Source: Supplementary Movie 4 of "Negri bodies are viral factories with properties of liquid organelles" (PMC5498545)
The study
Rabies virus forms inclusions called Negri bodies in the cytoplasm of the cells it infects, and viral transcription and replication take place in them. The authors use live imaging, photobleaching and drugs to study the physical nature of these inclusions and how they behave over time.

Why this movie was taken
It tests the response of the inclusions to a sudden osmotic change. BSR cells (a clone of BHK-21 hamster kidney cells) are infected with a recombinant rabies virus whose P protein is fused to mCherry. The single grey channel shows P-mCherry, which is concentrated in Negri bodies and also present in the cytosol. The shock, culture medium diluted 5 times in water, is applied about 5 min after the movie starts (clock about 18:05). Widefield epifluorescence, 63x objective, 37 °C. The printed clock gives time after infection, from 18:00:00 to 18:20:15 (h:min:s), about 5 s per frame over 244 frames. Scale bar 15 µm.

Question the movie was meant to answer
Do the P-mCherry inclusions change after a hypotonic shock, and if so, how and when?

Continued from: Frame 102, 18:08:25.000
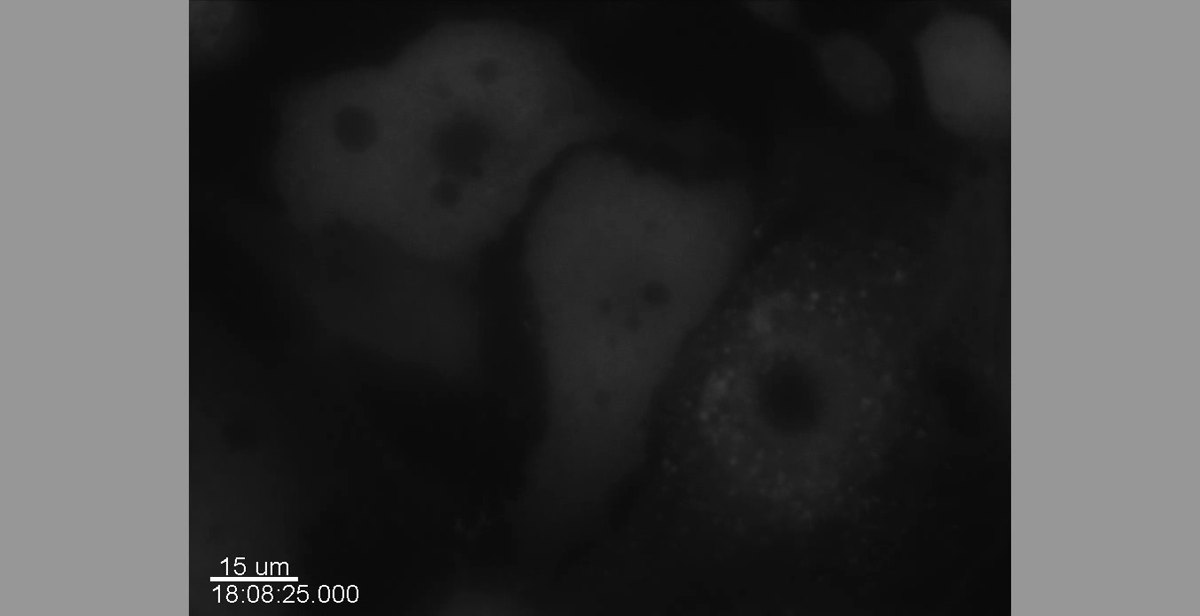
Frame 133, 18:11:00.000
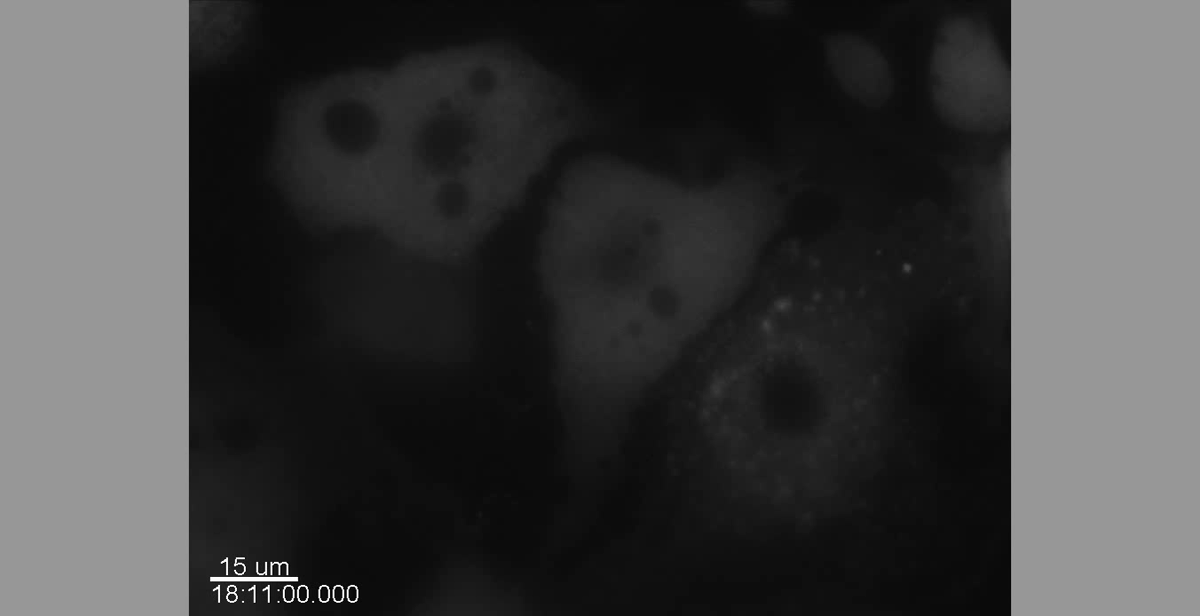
Nearly six minutes into the shock, P is probably starting to condense again at a few sites in the right-hand cell, though no large Negri body has returned. Where a diffuse P-rich patch still marks a former inclusion beside the nucleus, two spots sharpen and brighten several-fold between about 18:10:10 and 18:11:00, and a small body in the outer cytoplasm brightens steadily from about 18:10. Many neighbouring puncta dim or stay soft over the same time, so a focus change alone is a less likely cause. P may regain its threshold first where it is still most concentrated.

The other cells are still handling the water load. P stays spread through the upper and central cells, and their round P-free spaces keep growing, but slowly: the largest widens from about 7 to 9–10 µm, and the main one in the central cell from about 4 to 5–6 µm. Gradual growth with round outlines fits fluid-filled vacuoles, probably under pressure. Both cells also draw in further, the central one thinning its lower extension, while their cytosol brightens slightly. Volume recovery could be concentrating P again, but rounding into a thicker shape would also raise the signal. The central nucleus gradually reappears as a P-poor area from about 18:09:15, which weakens the idea that P had entered it.

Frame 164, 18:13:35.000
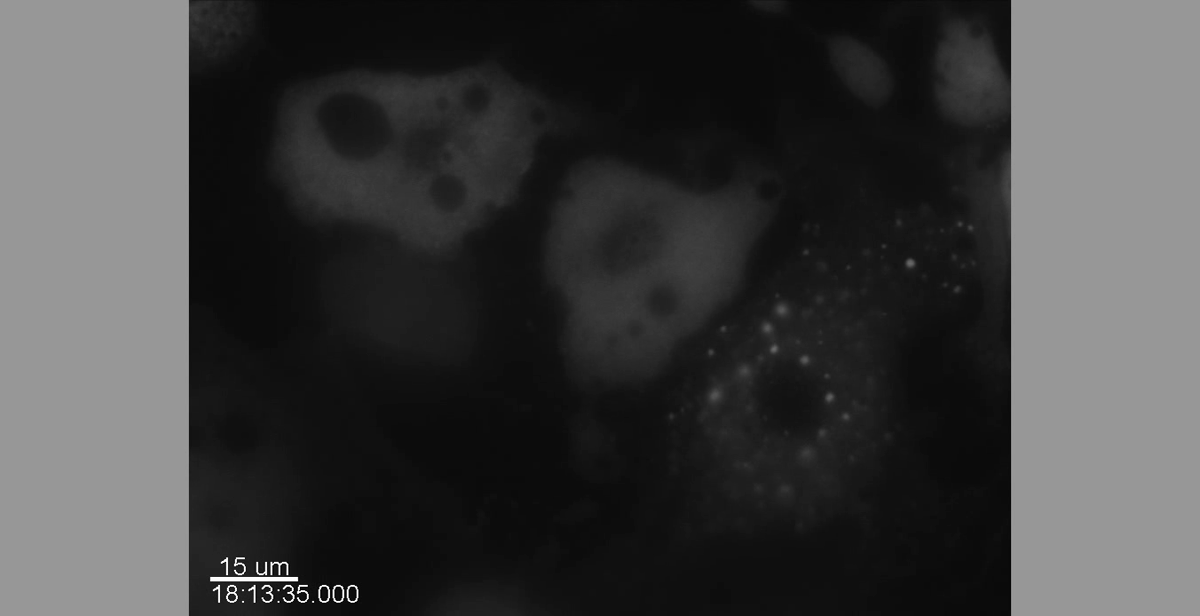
P condensation now spreads through the right-hand cell, about six to eight minutes into the shock. From about 18:11:50, new spots appear around the rim of its nucleus and in its outer cytoplasm, many where no punctum was visible, and they grow steadily brighter and rounder, the largest reaching about 1–2 µm. Focus may add to this, but a sustained gain at so many sites is hard to explain that way. The cell is probably shedding ions and water, restoring the concentration and crowding that hold P together. Many small bodies appear rather than the few lost large ones, as expected if droplets nucleate at scattered sites or grow on surviving puncta.

The upper and central cells still hold almost entirely diffuse P, with only faint specks in the upper one, so recovery differs between cells. Both keep contracting, the central cell withdraws its lower extension, and their diffuse P signal rises by roughly a quarter. Loss of water would concentrate P in this way, although a thicker cell would also look brighter. The upper cell's largest presumed vacuole lengthens to about 11–12 µm, while the other large ones barely grow, so water handling is incomplete there.

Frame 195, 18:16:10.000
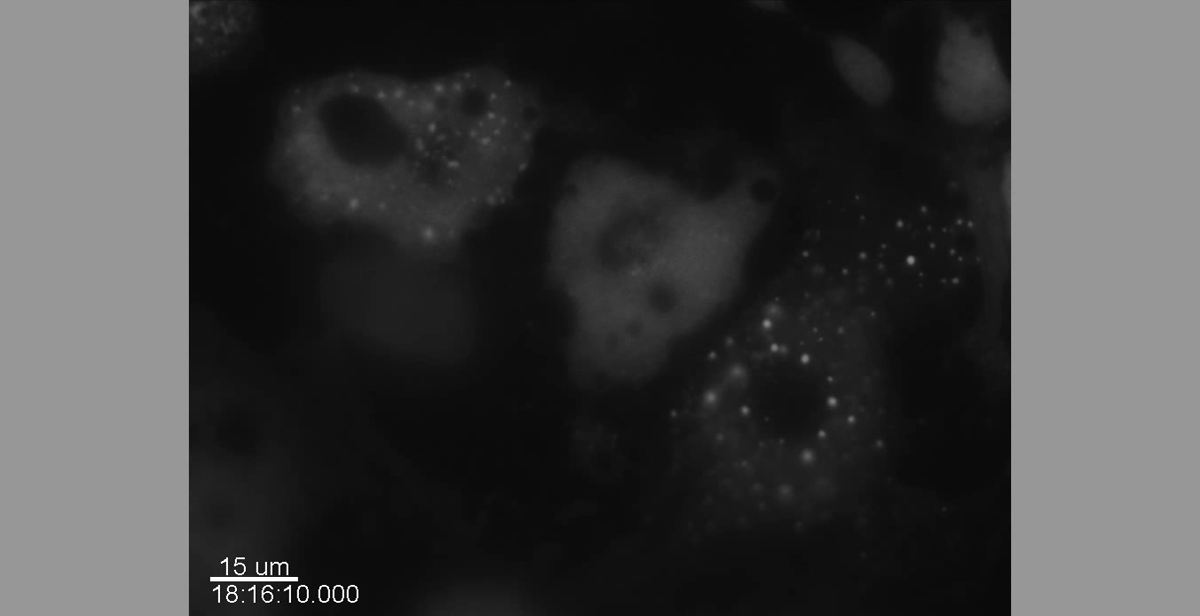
P is now condensing in the upper cell too, so recondensation spreads from cell to cell as dissolution did. Its nearly uniform P turns grainy by about 18:14:50. Over the next 80 s, dozens of small bodies brighten around the nucleus and along the cell edge, while vacuole outlines stay visible, which a focus change alone would not explain. Many sites condensing almost together suggests that the whole cytosol has crossed back over a concentration or crowding threshold, with P droplets nucleating locally or on surviving viral ribonucleoproteins. Much P still remains diffuse.

This cell also loses sight of the round vacuole below its nucleus by about 18:15:45, which may have emptied or moved out of focus. Its largest one persists and elongates, so recondensation does not require full vacuole recovery; vacuoles may even help by crowding P into less cytosol, as proposed for MxA condensates (PMC9655878).

In the central cell, faint specks come and go beside its nucleus from about 18:15:20, probably its own onset. The right-hand cell keeps its compact bodies, and its P-poor nuclear area widens from about 12 to 14 µm, as if the cell were flattening again while it recovers volume, though less haze from diffuse P could also reveal more of the nucleus. No large Negri body has returned.

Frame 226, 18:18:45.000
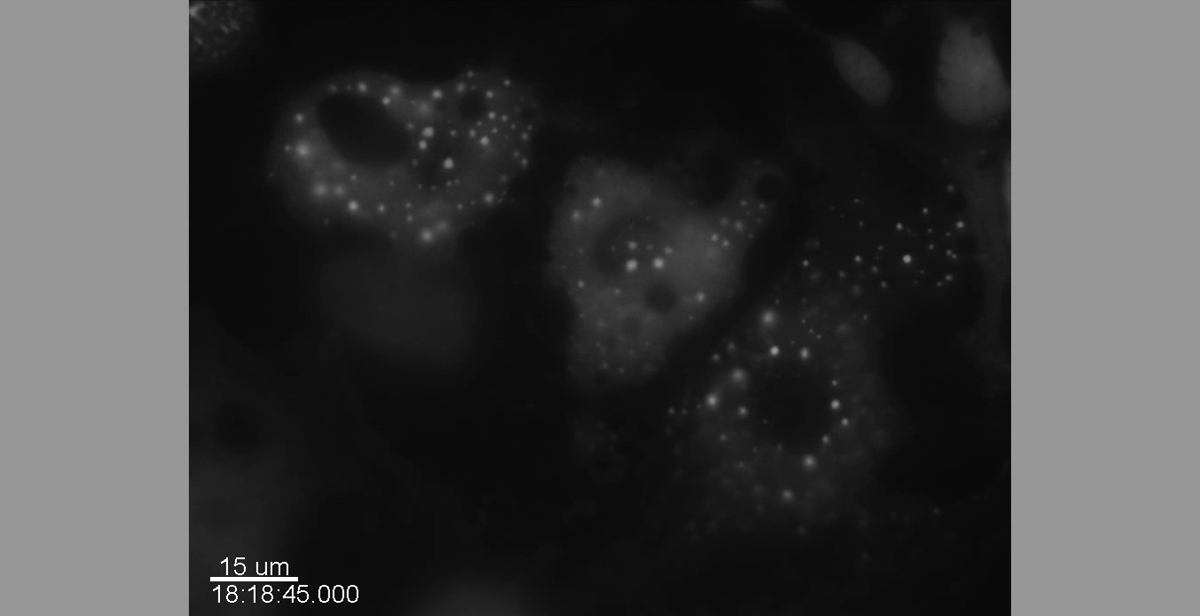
P is now condensing in the central cell, so all three main cells have reversed the dissolution. Spots beside or overlying its nucleus become distinct by about 18:16:50 and grow to about 1.5 µm. Smaller ones follow in its upper and right-hand cytoplasm, then its lower part by 18:18:45. Its diffuse P dims slightly as bodies grow, as expected if they draw on the released pool, although bleaching could contribute.

The right-hand cell dissolved last and recondensed first, while the upper and central cells did the opposite. This supports the idea that cells lie at different distances from one reversible threshold, perhaps through differences in P and N levels or volume recovery.

The new bodies also appear to merge. In the right-hand cell, two beside the nucleus come into contact at about 18:17:20 and form one compact body by 18:18:00. In the upper cell, two beside the nucleus join at about 18:17:10 and are round by 18:17:40, and in the central cell a larger spot takes in a small neighbour by 18:16:50. Contact followed by rounding within about 40 s matches the merger before the shock, so the recondensed bodies are probably liquid-like too, though overlap in depth is possible. Merging and P uptake can both explain their growth. The largest vacuoles of the upper and central cells persist. Many small bodies still replace the former large Negri bodies, and whether they transcribe RNA is not shown.

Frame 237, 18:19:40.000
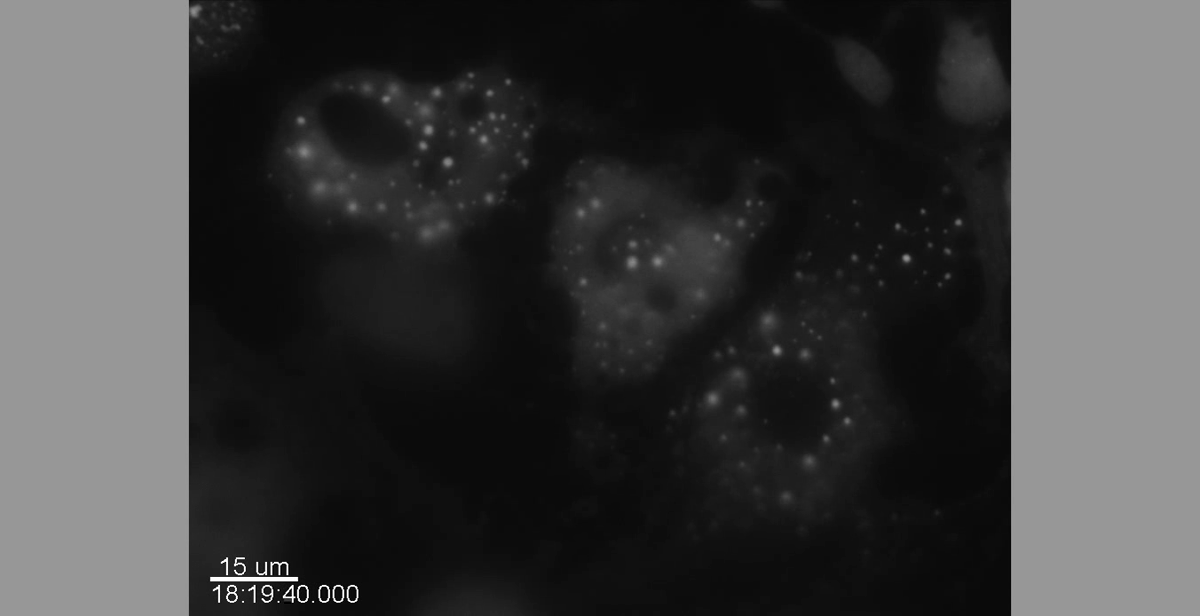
The recondensed state is holding while the central cell, the last to begin, is still catching up. Its lower cytoplasm and upper right-hand extension now carry more distinct P-rich spots, and those already present look slightly brighter. They emerge gradually over the 55 s, even as several bodies low in the upper cell and around the right-hand nucleus soften through a small focus shift. Continued uptake of diffuse P is therefore likely, though cells at other depths could be coming into better focus. That caution applies especially to the puncta sharpening in the partly visible cell beyond the upper one.

The upper and right-hand cells keep most of their bodies in place, with no clear merger in this short interval. The pairs that merged earlier had lain within 1–2 µm of each other; bodies farther apart probably meet rarely in crowded cytoplasm, so rebuilding a few large Negri bodies would take longer than this recording. The upper cell's large vacuole and the central cell's main one barely change, so P can stay condensed before the vacuoles have resolved.

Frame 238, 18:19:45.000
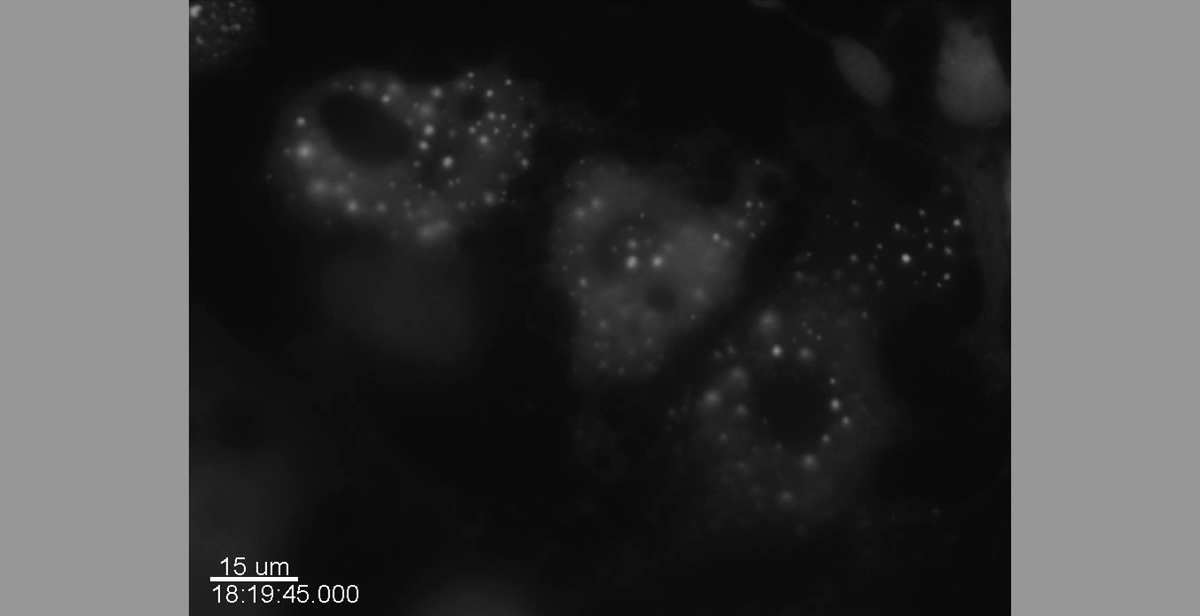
The recondensed state does not visibly change over these five seconds. P stays in the same scattered small bodies in the upper, central and right-hand cells, against an unchanged diffuse pool, and the large vacuoles of the upper and central cells persist. During the shock, five seconds was enough for a large inclusion to turn ragged, so this stillness suggests that conditions in the cytosol now favour condensed P. It does not show that the bodies are solid, since P could still be exchanging with the cytosol.

A few bodies low in the upper cell and left of the right-hand nucleus look softer, and two in the upper cell blend together. Neighbouring bodies stay sharp in the same cells, so a slight focus change at that depth is likelier than renewed dissolution or fusion. The central cell's slow gain in spots is too gradual to detect over this interval.

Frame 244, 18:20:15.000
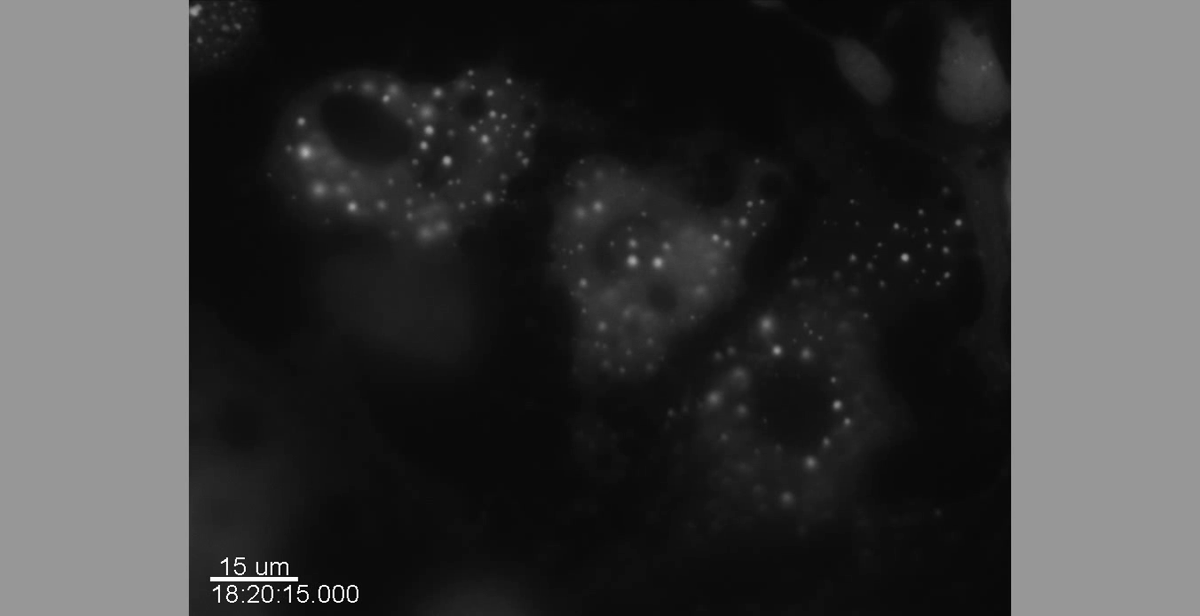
The recondensed state holds to the end of the movie, about 15 min after the shock. P stays in many small, round bodies in the upper, central and right-hand cells, and none visibly dissolves or merges. The bodies low in the upper cell that had softened and blended are distinct again at the same sites, which supports a focus shift rather than fusion. Spots also sharpen in the central cell, so focus cannot be separated from further P uptake. The large vacuoles persist, and the left-hand cell shows only dim haze, so its recovery is not demonstrated.

Overall, the Negri bodies dissolved within about 20–90 s, depending on the cell, and P recondensed over minutes while the medium was presumably still dilute. That fits phase-separated droplets held by weak, reversible interactions, with fast dilution by water and slower restoration as cells adjust volume and ions, though neither was measured. The large factories had not been rebuilt.

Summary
Rabies virus concentrates its polymerase cofactor P in Negri bodies, while a second pool of P fills the cytosol. Before the shock the large bodies persisted, and two small ones in the upper cell appeared to touch and round up (18:04:20–18:05:00). After medium was diluted at about 18:05:05, the large bodies still held their P at 18:05:15, then lost it abruptly: those of the central cell were clouds by 18:05:20 and the upper cell's by 18:05:25. The left-hand inclusion was a haze by 18:05:45, and the right-hand cell lost its large bodies by about 18:06:40, one leaving a diffuse P-rich patch. Cytosolic P rose where inclusions dissolved, which argues for release rather than bleaching. Probable vacuoles then grew in the upper and central cells from about 18:07:10. P recondensed into many small bodies: in the right-hand cell at a few sites from about 18:10:10 and widely from 18:11:50, in the upper cell from 18:14:50 and in the central cell from about 18:15:20. Some of the new bodies then appeared to merge and round up. Weak, reversible contacts probably hold P together: water dilutes P and reduces crowding quickly, and slower volume recovery restores both. No large factory had re-formed by 18:20:15.

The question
Yes. P-mCherry inclusions dissolve within roughly 20–90 s of the shock, then P begins to recondense after about 5–10 min, depending on the cell. The movie answers this clearly for the three main cells. Frames from 18:05:20 to 18:06:40 show dissolution; 18:05:50 catches it complete in the upper and central cells while the right-hand cell's bodies are ragged. Frames at 18:16:10 and 18:20:15 show recondensation. The left-hand cell's recovery is not demonstrated. Reversibility and merging with rounding fit liquid-like droplets but do not prove liquidity. Other condensates behave alike: in cells kept in diluted medium, MxA condensates dissolve in 1–3 min and re-form 7–15 min later (PMC9655878), and parainfluenza virus 5 inclusions are disrupted by hypotonic shock (PMC11392044). Only P is labelled, so whether N and viral RNA also disperse is unknown; N in Negri bodies does not recover after photobleaching, unlike P (PMC9767369), so they could differ. Neither cell volume nor an isotonic medium change is shown.

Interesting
First, the right-hand cell dissolved last and recondensed first, while the upper and central cells did the opposite. Cells may lie at different distances from one threshold, set by P and N levels or volume recovery. The order is clear, the cause a guess from few cells; measuring P, N and volume per cell across graded dilutions would test it.

Second, fine puncta outlast the large bodies in the right-hand cell, and two of its earliest recondensing spots arise in the residual patch at a former inclusion site. Leftover P or surviving ribonucleoproteins could seed condensation. I am fairly sure of the persistence and the place, less of seeding, since many later spots appear where no punctum was visible. Imaging labelled N and viral RNA together with P through the shock would test it.

Third, round P-free spaces grow after dissolution, one to about 12–13 µm long, and persist while P recondenses. They are probably vacuoles, and by crowding the cytosol they might even favour condensation, as proposed for MxA (PMC9655878). Against a general requirement, the right-hand cell recondenses first without obvious large vacuoles. Growth is clear, identity and role uncertain; membrane and fluid-phase dyes, and blocking membrane internalisation, would test them.

